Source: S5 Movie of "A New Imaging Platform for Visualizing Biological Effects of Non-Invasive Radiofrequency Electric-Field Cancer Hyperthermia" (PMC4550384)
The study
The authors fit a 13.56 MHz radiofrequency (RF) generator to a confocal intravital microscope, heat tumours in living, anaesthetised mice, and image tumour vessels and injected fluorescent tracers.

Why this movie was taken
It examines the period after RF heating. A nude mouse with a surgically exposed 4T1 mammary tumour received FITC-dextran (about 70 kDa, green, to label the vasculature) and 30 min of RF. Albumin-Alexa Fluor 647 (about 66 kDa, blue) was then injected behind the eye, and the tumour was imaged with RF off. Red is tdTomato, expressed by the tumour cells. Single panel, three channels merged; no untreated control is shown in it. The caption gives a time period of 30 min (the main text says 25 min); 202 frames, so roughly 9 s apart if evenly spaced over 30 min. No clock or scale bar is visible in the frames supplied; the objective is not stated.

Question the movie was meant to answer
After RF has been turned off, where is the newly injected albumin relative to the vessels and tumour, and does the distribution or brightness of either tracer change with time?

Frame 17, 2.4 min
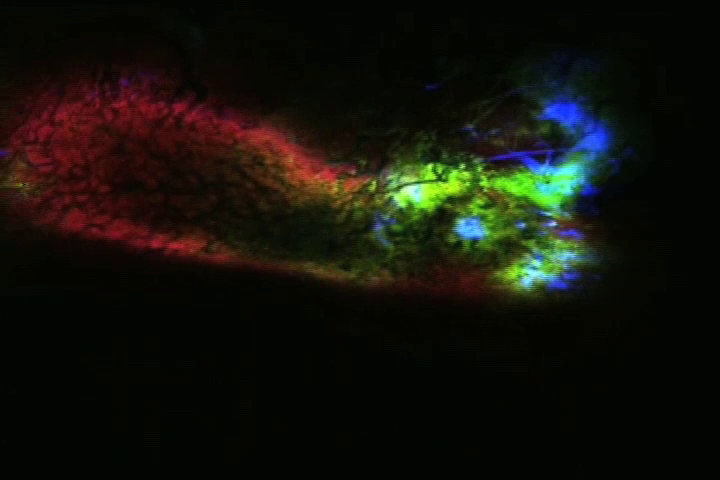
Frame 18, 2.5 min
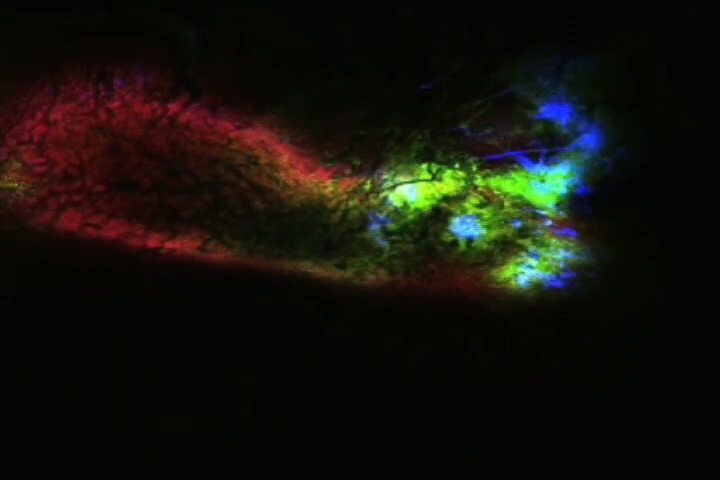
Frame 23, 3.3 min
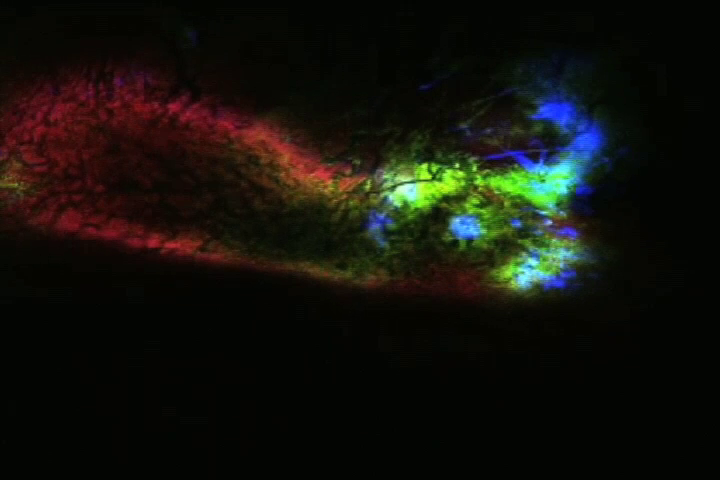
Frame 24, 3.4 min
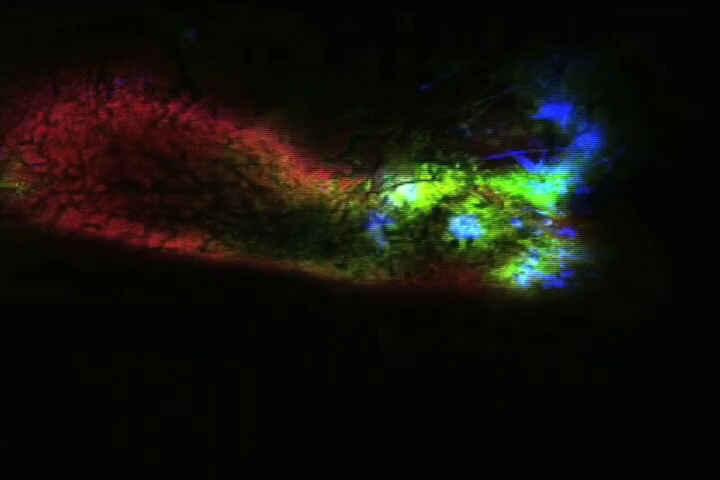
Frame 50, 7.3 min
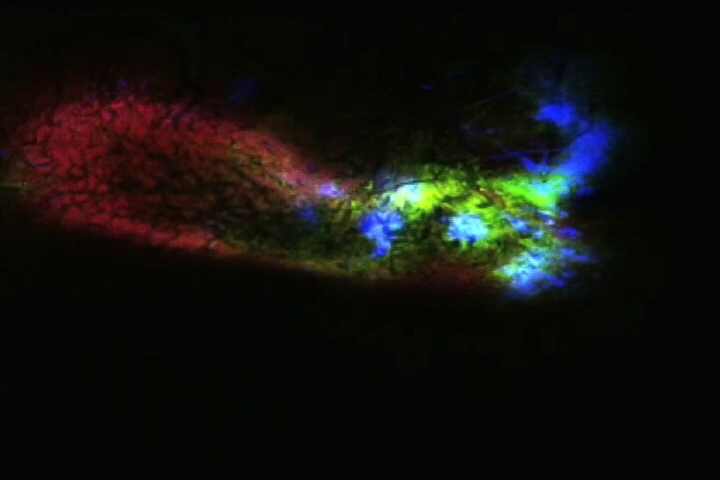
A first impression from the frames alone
Separate albumin foci switch on in sequence, minutes apart, broadly toward the tumour mass. Seen: a border focus appears from about 1.2 min, further foci at about 3.5 and 5.7 min, a lower-margin focus at about 7.5 min, and a focus between existing deposits at about 11.6 min. They start apart and join later. Known: tracer circulates through the body within about a minute, so minute-scale delays need slow local delivery, slow leakage or depth effects. Inference: vessels may reopen or leak one by one, or plasma may creep through a nearly stagnant network. The 11.6 min focus lies between older ones, so the order is not a simple diffusion front.

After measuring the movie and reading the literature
Tracer enters heated tumour patch by patch
In one mouse tumour imaged after heating, newly injected fluorescent albumin did not spread in as one smooth front but came up at five followed sites one to three minutes apart, then the patches grew and merged; the cause was not tested.

Albumin injected after radiofrequency heating enters this tumour in pieces: 5 of 5 followed sites, in one animal, rise at different times. The decisive test, depth held fixed while they rise, cannot be run on these files; nor can a no-RF comparison, shown only as stills. The one other albumin experiment does not repeat the stagger cleanly: three of four sites there begin almost together while focus moves.

In the blue channel, small deposits appear at the border with the tdTomato-rich mass, enlarge and later fuse. After correcting drift of about 67 pixels and subtracting red bleed, the five sites reach a tenth of plateau at 1.3, 3.6, 5.5, 7.5 and 10.7 min, assuming even frame spacing, close to the reader's list. They are ramps of four to eight minutes, so "switch on" is too strong. Three of five stay separate for over two minutes, two for little more than one. Position explains 15% of onset variance, and the last site lies between older ones. The order holds at three of four thresholds; at the highest the last two tie.

The operator refocuses near frames 174-185. Afterwards the left part of the red section closely matches frames 17-29 (r about 0.935). At new deposits red is unchanged (71 to 72) while blue rises from 21 to 213. Focus therefore did not create the deposits, although the match fails further right and is poor at the lower-margin site, and site C starts on a focus step. One deposit creeping below the section and surfacing at several places remains possible.

Mechanism is inference. Places already bright with FITC-dextran lit earlier (Spearman -0.60, pixels not independent). FITC rose where albumin arrived (44 to 61) and not in the far tumour; but green/red also rose somewhat in nearby albumin-free tissue, and one of five sites shows no link. Display bleed is excluded. Uneven delivery or leakage of plasma fits best; reopening, new leaks and slow filling cannot be separated, and a role for RF is untested.

Fig 8 prints stills with the patches visible and plots only mean curves; the text does not describe the sequence. Discrete, dynamic leakage in 4T1 tumours is known (PMC9820361), as is leakage from an irregular vessel under RF. What is left as new is the timing at five sites after heating: a new case of a known kind.

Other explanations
(1) One connected deposit advancing below the section, by convection or along a deeper vessel, and surfacing at several points: about 23%. For: patches merge, D and F are separate only briefly, and the deeper section shows a dim continuous cloud. Against: nothing decisive, since deeper planes were not imaged during the onsets. 
(2) Focus drift reveals pre-existing deposits: about 5% as main cause. For: the red section shrinks steadily, there are focus steps, C starts at one. Against: a closely matching section after refocusing holds albumin absent before, and deposits persist in deeper frames 177-183. It may shift single onsets. 
(3) Display threshold or saturation acting on a uniform rise: about 5%. Against: flat baselines and order stable at three of four thresholds. 
(4) Simple diffusion front from the right: about 2%. Against: E precedes the tissue around it, F lies between older deposits, x explains 15%. For: there is a broad right-to-left trend (Spearman -0.39).

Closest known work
Nearest opened: PMC9820361: in 4T1 tumours nanoparticles leave through micro-leakages within minutes and rarer macro-leakages hundreds of microns wide, described as dynamic; it cites Matsumoto 2016 and Naumenko (neither opened). Same: discrete, dynamic leak patches in 4T1. Left as new: measured onset times at five sites for albumin after RF, with a before/after focus check, in one animal. 
PMC4927593 (opened): same set-up; an irregular vessel swells and bursts near 45 C, spilling albumin and quantum dots; regular vessels respond less. Differs: during RF, one event. 
PMC10887035 (passages): two ultrasound-bubble leak events, one fast, one slow (282 s). 
PMC2033749 (opened): cites vessels opening and closing in rodent tumours, but did not find it in melanoma xenografts. 
PMC5347121 (passages): RF raises albumin loading in 4T1, no live sequence. 
PMC8426228 (abstract only): first-pass imaging of tumour vessels.

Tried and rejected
Diffusion front (15% of onset variance). Focus drift as main cause (before/after section). Red-to-blue bleed (0.25 subtracted). Blue colour leaking into green (slope about 0). Repeated frames (none; the large jumps are refocusing). Abrupt switching (ramps of minutes). Replication in S3/S4: failed as a clean repeat, three of four sites start almost together while focus moves.

